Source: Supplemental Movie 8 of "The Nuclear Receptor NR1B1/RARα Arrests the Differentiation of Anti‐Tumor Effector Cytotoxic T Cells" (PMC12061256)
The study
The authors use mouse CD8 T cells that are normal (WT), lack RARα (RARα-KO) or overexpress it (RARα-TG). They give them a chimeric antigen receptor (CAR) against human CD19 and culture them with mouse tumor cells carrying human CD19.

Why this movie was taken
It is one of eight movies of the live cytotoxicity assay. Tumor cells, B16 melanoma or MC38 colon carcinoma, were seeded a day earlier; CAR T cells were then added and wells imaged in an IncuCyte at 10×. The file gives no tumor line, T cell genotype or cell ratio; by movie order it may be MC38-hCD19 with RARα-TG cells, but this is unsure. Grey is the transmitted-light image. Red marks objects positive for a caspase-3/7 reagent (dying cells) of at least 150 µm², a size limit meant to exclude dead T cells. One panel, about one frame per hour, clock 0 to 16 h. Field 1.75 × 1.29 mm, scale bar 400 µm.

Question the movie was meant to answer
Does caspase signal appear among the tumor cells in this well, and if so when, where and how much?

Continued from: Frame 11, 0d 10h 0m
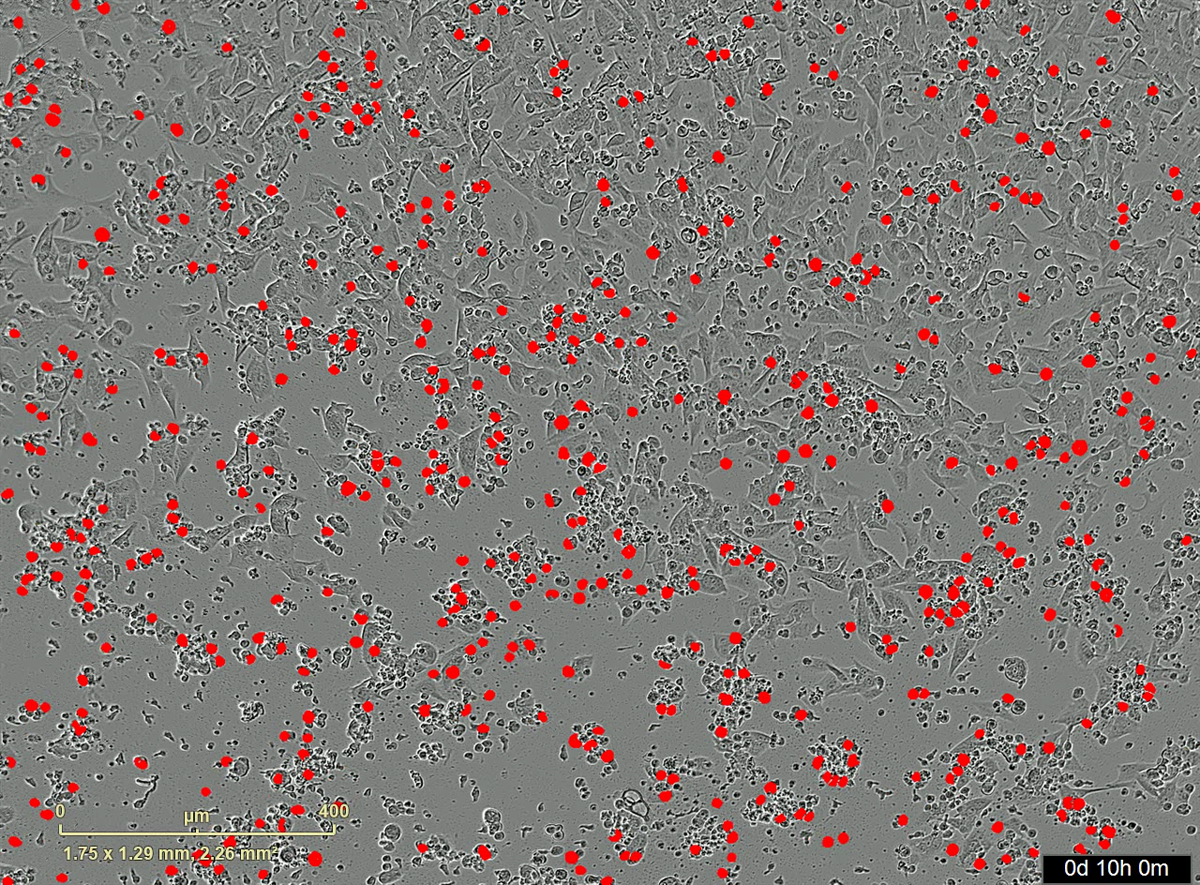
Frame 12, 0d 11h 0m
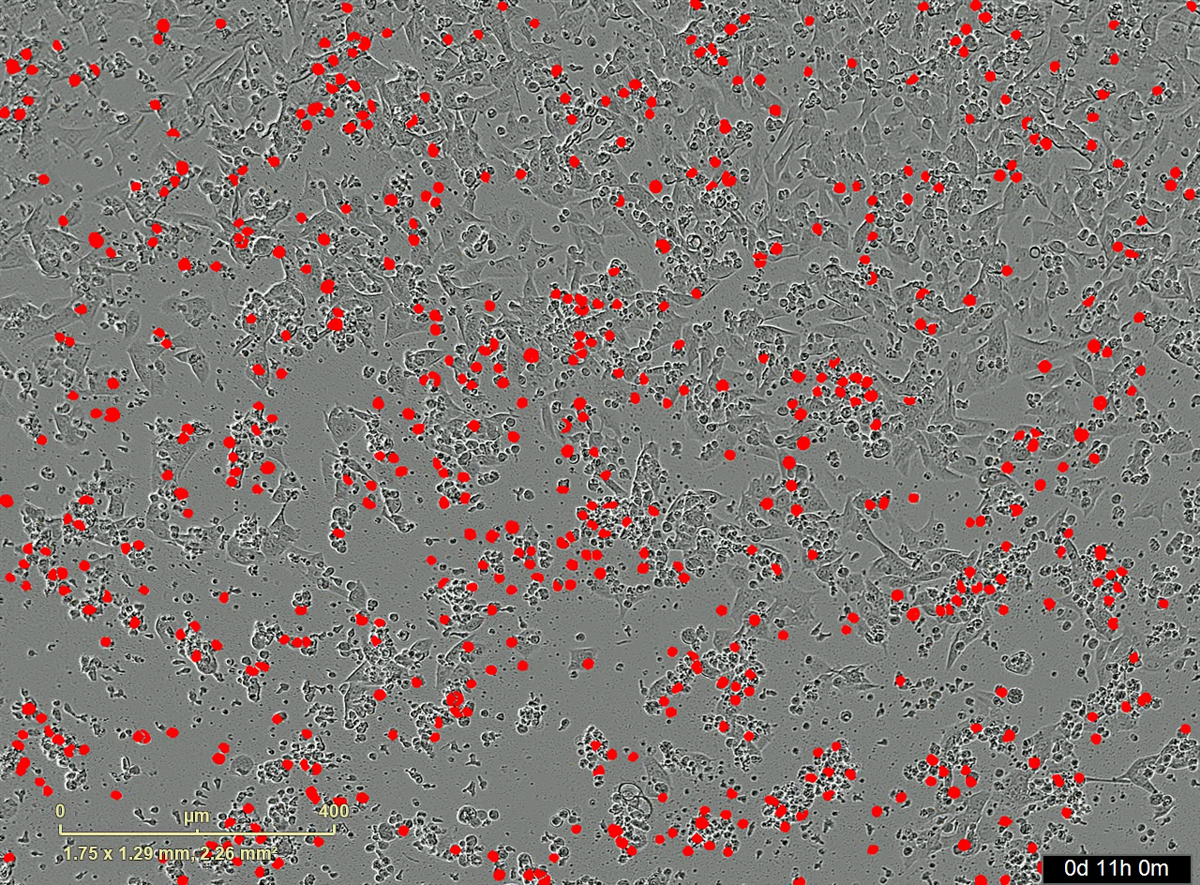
The CAR T cells keep killing, but losses of dying cells now offset more of the new deaths: caspase-positive objects total about 515, a gain of about 55 on roughly 460 and smaller than the hour before. The pattern turns over strongly beneath that total, and about half of the objects had no counterpart nearby an hour ago. A T cell-laden knot in the sparser part has become smaller and looser, with many more signals in and around it, probably as dying targets lose attachment and release the cells bound to them. A neighboring knot roughly doubled to about nine signals, as did one within the dense layer, while several other patches lost signals. Death therefore seems to peak locally, knot by knot.

The isolated flat tumor cell that gained a positive object last hour still carries one, yet remains spread. It could be an early apoptotic cell, but an adherent dying T cell or corpse is also plausible, so contact with a signal does not prove that cell is dying. The dense layer still holds many flat, nucleated survivors.

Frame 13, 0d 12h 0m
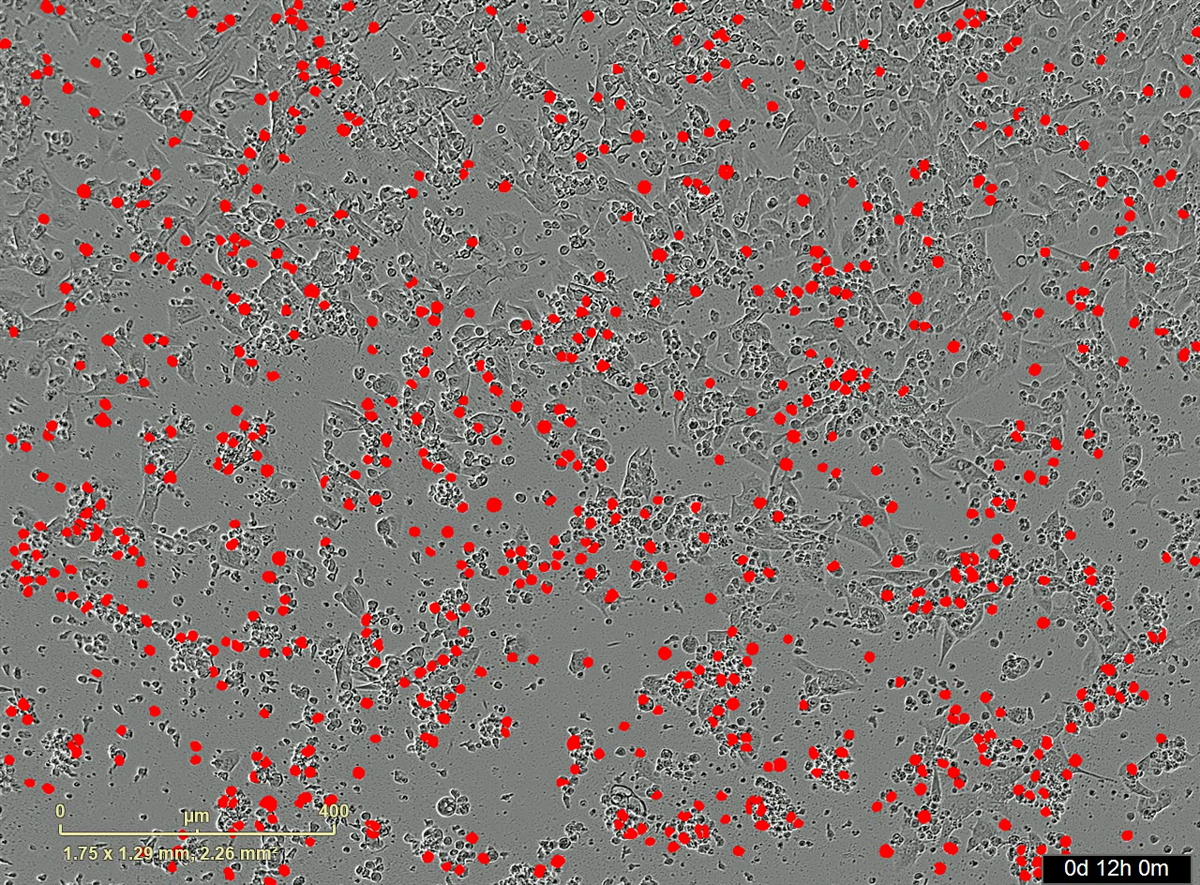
The CAR T cells have opened a new killing focus inside the dense tumor layer: one T cell-laden patch went from two or three caspase-positive objects to about ten within the hour. Such a synchronous jump could mean that many contacts made earlier matured together, with apoptosis trailing granzyme delivery. Two knots in the sparser part also gained strongly, while a formerly crowded patch in the dense layer and the loosened knot in the sparser part held steady or lost signals. This supports the knot-by-knot rise and fall. New foci outweighed losses this hour: the total climbed by about 100 to roughly 615, one of the largest hourly gains so far, so killing has not slowed.

At one knot's edge, a pointed tumor cell now stands separated and carries a signal, probably because neighbors rounded or detached. The isolated flat cell still has not rounded after three frames, and its signal has shifted from over the cell to its edge. That favors an adherent corpse or dying T cell over its own apoptosis. Many flat, nucleated tumor cells persist in the dense layer, so clearance remains incomplete.

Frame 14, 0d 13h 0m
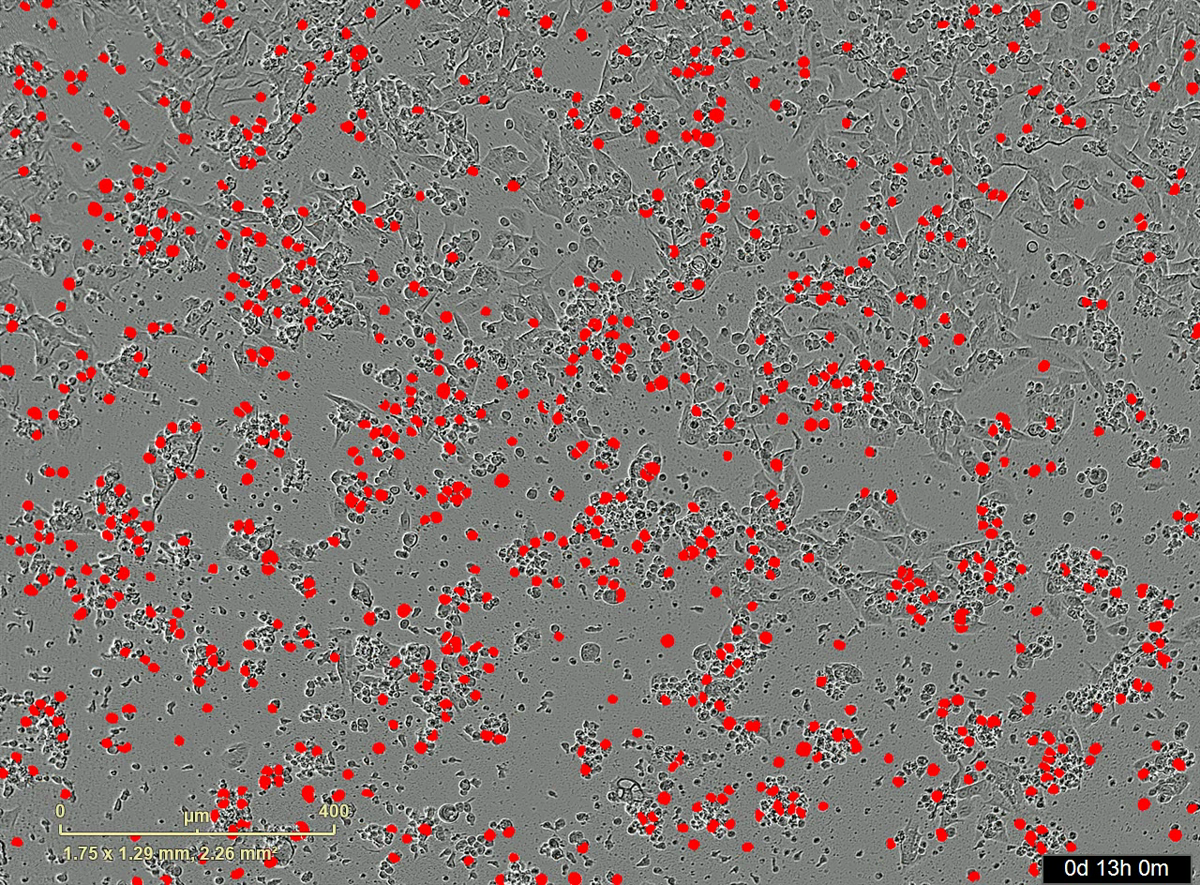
The CAR T cells are converting more contact into death, and tumor islands are collapsing around them. In the sparser part, an island of fan-shaped and triangular cells has contracted into narrow remnants and a compact knot carrying about six caspase-positive objects, probably as caspases dismantle the cytoskeleton and adhesions. A nearby spindle-shaped cell has crumpled beside small T cell-like bodies while still negative, so retraction may precede detectable caspase activity.

A tight ball of cells went from about one signal at its edge to roughly six. Some signal-poor knots may therefore simply have been at an earlier stage, although dying T cells in the ball could contribute.

Two dense-layer patches also gained, while one toward the opposite side lost most of its signals. The total rose by some 55 to about 670, a smaller gain than the hour before, so turnover offsets part of the new death. The isolated flat cell has lost its adjoining signal, supporting an adherent corpse, but now looks smaller and may be injured. Many flat survivors remain in the dense layer.

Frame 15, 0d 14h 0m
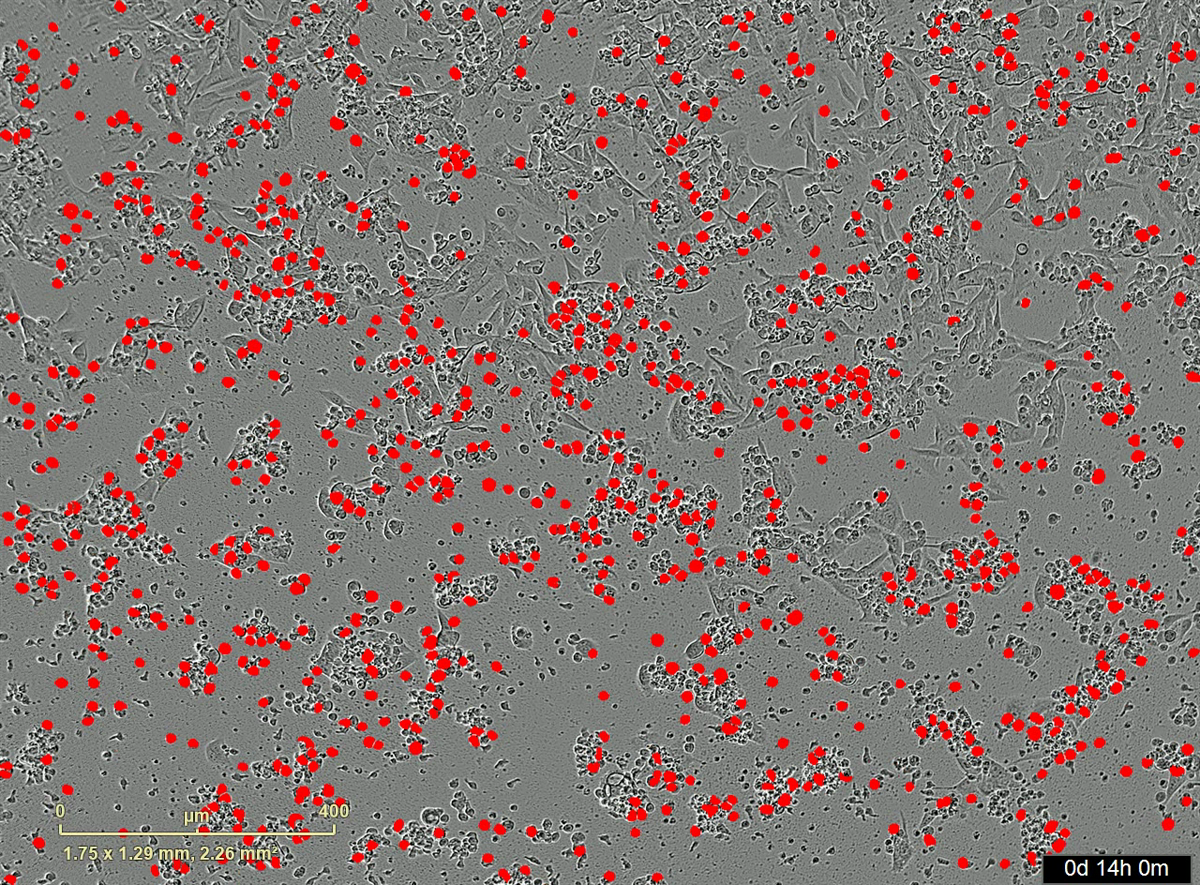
The CAR T cells are pushing deeper into the dense tumor layer, where death again breaks out patch by patch. One T cell-laden clump went from about one caspase-positive object at its edge to eight or nine, which could mean that contacts made over previous hours matured almost together. Beside it, a broad, flat, nucleated tumor cell has become smaller and pointed, with a signal now against it. Its own caspases could be dismantling its adhesions, but the signal might instead belong to an adherent dying cell. A thickly populated region at the dense layer's far corner gained by more than half.

The most crowded central knot gained several signals and became more compact, whereas several other patches lost some, probably as corpses detached or shrank below the size limit. The total nonetheless climbed by about 85 to roughly 755, with the dense half now nearly matching the sparser half. The isolated flat cell has contracted further and again has a signal at its edge, so its own injury now looks more likely than it did. Flat, nucleated tumor cells remain between the knots, and clearance is incomplete.

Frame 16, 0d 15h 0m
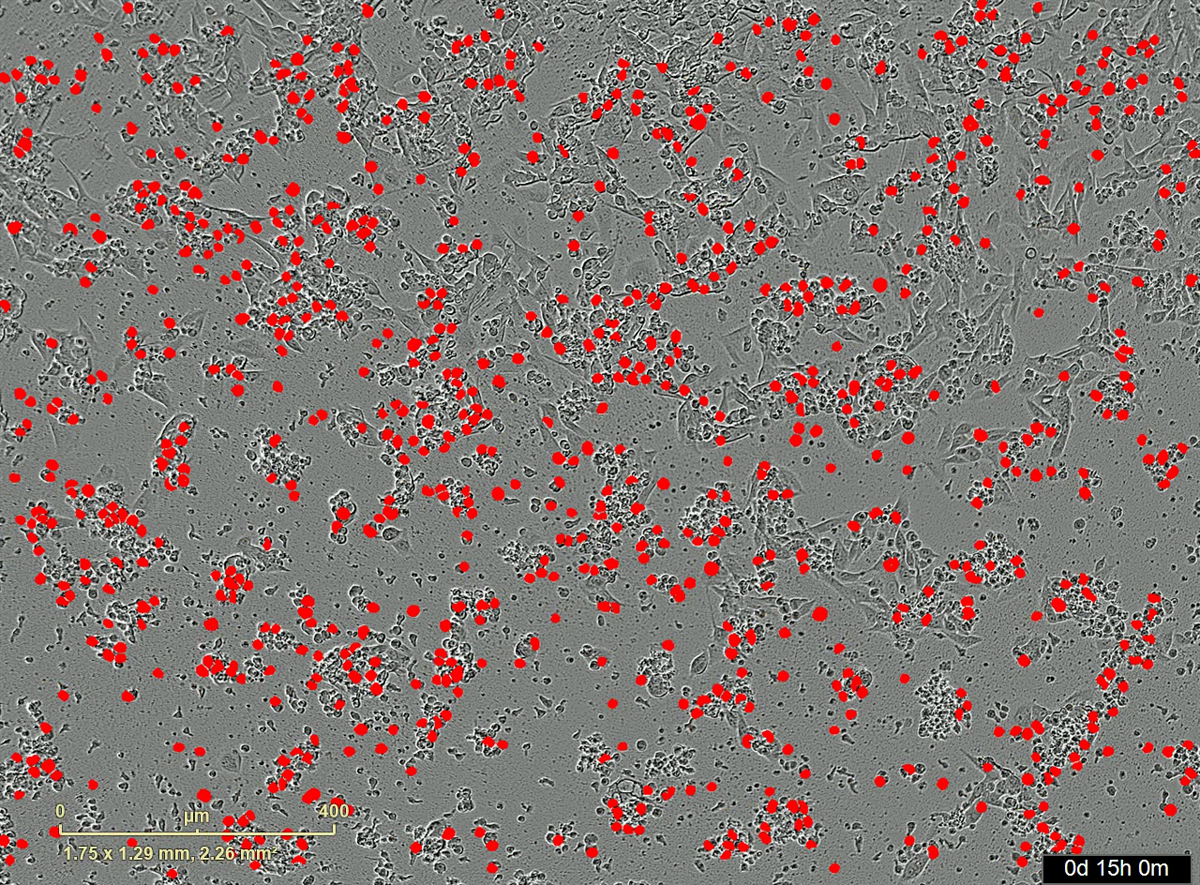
The rise in caspase-positive objects pauses for the first time: the total stays near 755, but its distribution shifts. The dense half gains signals while the sparser half loses them, and the dense half now carries slightly more. Killing probably continues where targets remain, while corpses drop out where most targets are already gone.

At the edge of the dense layer, a loose strand of T cell clumps and elongated tumor cells has contracted within the hour into one compact knot, with about fifteen positive objects, mostly around its rim. Dying cells pulling in and detaching could produce this, while T cell-to-T cell adhesion probably helps gather the clump.

In the sparser part, a T cell-covered tumor island rose from about three signals to eight or more. In the dense layer, the clump that flared to eight or nine an hour ago keeps only about four, and the most crowded central knot is broader and has lost about half of its signals, so both flares were transient. Flat, nucleated tumor cells persist in the dense layer.

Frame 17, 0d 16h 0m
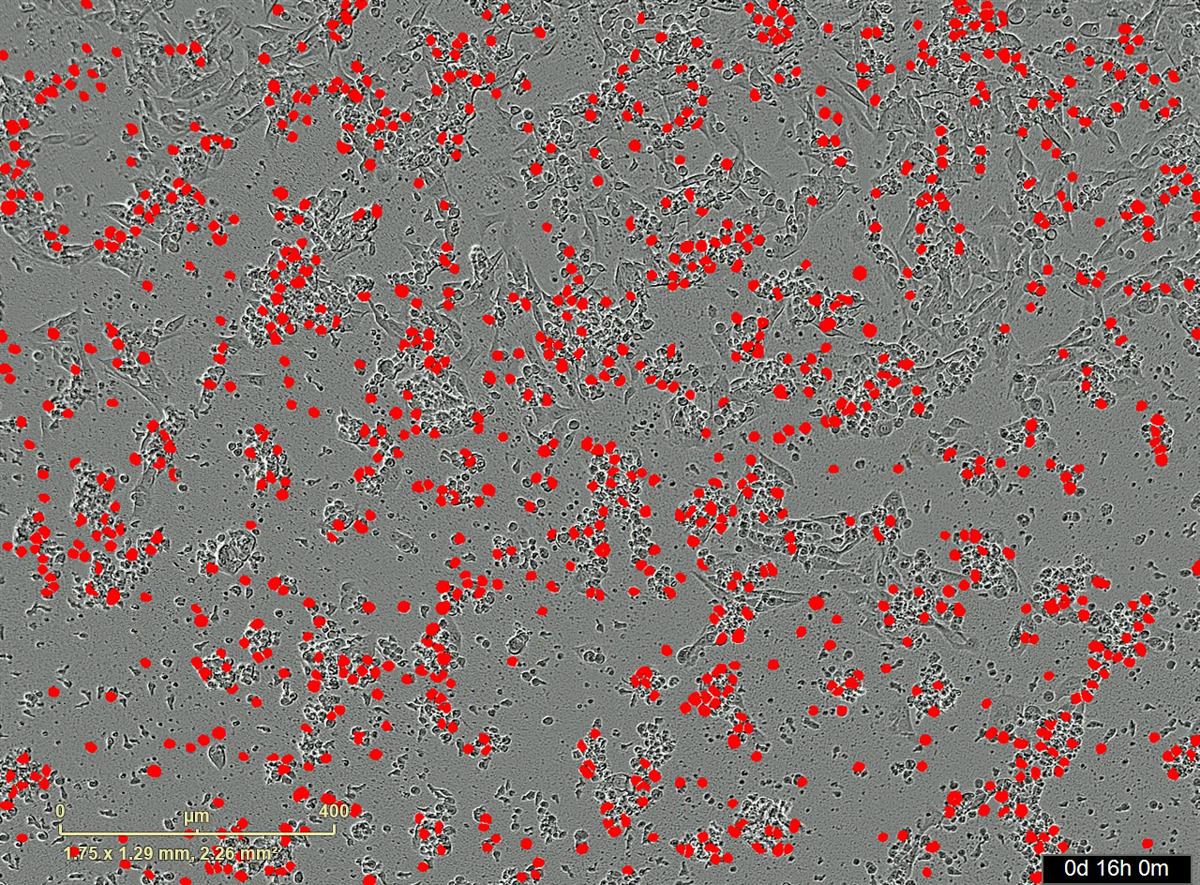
The CAR T cells are still bringing fresh targets to apoptosis at the last time point: after the previous hour's pause, the total rises by about a tenth, to roughly 840 objects. Two T cell-laden knots that were almost unmarked an hour ago, one in the dense layer and one in the sparser part, now carry about six caspase-positive objects each. A dense-layer patch next to a bare gap has roughly doubled to about twenty. This supports the idea that signal-poor knots are often at an earlier stage.

The knot that compacted at the dense layer's edge an hour ago has already lost most of its signals while many compact cells remain on it, probably because corpses detached or shrank while T cells stayed bound.

Long, narrow tumor cells now extend from a knot below the center, either pulled thin by retraction or still migrating. Flat, nucleated tumor cells persist in the dense layer. Over 16 hours, caspase activation went from none to roughly 800 to 900 objects, taking off after two to three hours and reaching the whole field, but clearance stayed incomplete. A companion well without T cells ends with three such objects and a nearly closed layer, so almost all of this signal depends on adding the T cells. How much is CAR-specific, or from dying T cells, remains unmeasured.

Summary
CD8 T cells use their CAR to bind human CD19 on adherent tumor cells. In other work, such contact triggers perforin and granzyme release, which activates caspase-3 in the target. At 0 h the tumor layer was spread, healthy and unmarked. By 1 h roughly two thousand T cells had settled on it, and by 2 h they were gathering into knots, yet only five or six objects were caspase-positive. The count reached about 25 at 3 h, 95 at 5 h, 225 at 7 h, 385 at 9 h and 615 at 12 h, then about 755 at 14 h. It paused for one hour and ended near 840 at 16 h. From 6 h the net rise averaged about 70 objects per hour, without a lasting plateau. Signals rose and fell knot by knot, so each total is a balance of new deaths, loss of corpses and merging of neighbors, not a cumulative death count. Meanwhile the tumor layer retracted and broke into T cell-covered islands with wider bare gaps and debris. Flat or elongated tumor cells persisted, mostly in the initially dense region.

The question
Yes, caspase signal appears among the tumor cells. It is absent at 0 h, sparse at 1 to 2 h and clearly rising from 3 to 4 h. It starts at scattered sites, more than half in the sparser region, reaches the dense layer by 5 to 7 h and covers the field by 10 h, concentrated on T cell knots. By 15 h the dense half carries slightly more signal than the sparser half. The last frame shows roughly 800 to 900 objects, depending on how touching ones are split, and incomplete clearance. A companion well without T cells shows about 30 objects at 1 h, falling to three at 16 h while its layer closes its gaps. The early handful is therefore within background, whereas the later rise depends on adding T cells. Amount is answered only partly, because crowded signals merge, corpses leave the count and clumped dying T cells may enter it. Another well with a similar T cell number ended near 1,000 to 1,100 objects, and one with about twice as many T cells peaked near 1,200 to 1,400 at 8 h. Without genotype and ratio labels, this well cannot show CAR dependence or any RARα effect.

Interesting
1. Some T cell knots carry few signals, then gain many within one hour. Some hold them, as the ball that flared at 13 h does, while the clump that flared at 14 h had lost about half by 15 h. Targets may accumulate sublethal hits from several T cells before dying, as shown in other work with cytotoxic T cells and B16 melanoma (PMC8410835). The jumps are visible, but the mechanism is a guess. Minute-scale imaging of labelled T cells with a calcium or membrane-damage reporter in targets would test it.

2. Tumor cells retract and islands shrink, sometimes before a signal is detected, as at 13 h. This could be caspase-independent injury, contact-driven contraction or reagent lag. The retraction is fairly sure, because the layer without T cells fills its gaps instead. Labelled tumor cells, a membrane-impermeant dye and caspase inhibition would separate these.

3. T cells gather in knots that enlarge and sometimes outlast their signals. Activated T cells form LFA-1- and ICAM-1-dependent aggregates in mouse tumors (PMC6143661), so adhesion between them may concentrate attack locally but leave other targets, such as the dense-layer survivors, less engaged. The clustering is clear; its effect is uncertain. LFA-1 blockade, CD19-negative targets and testing survivors for CD19 loss would help.

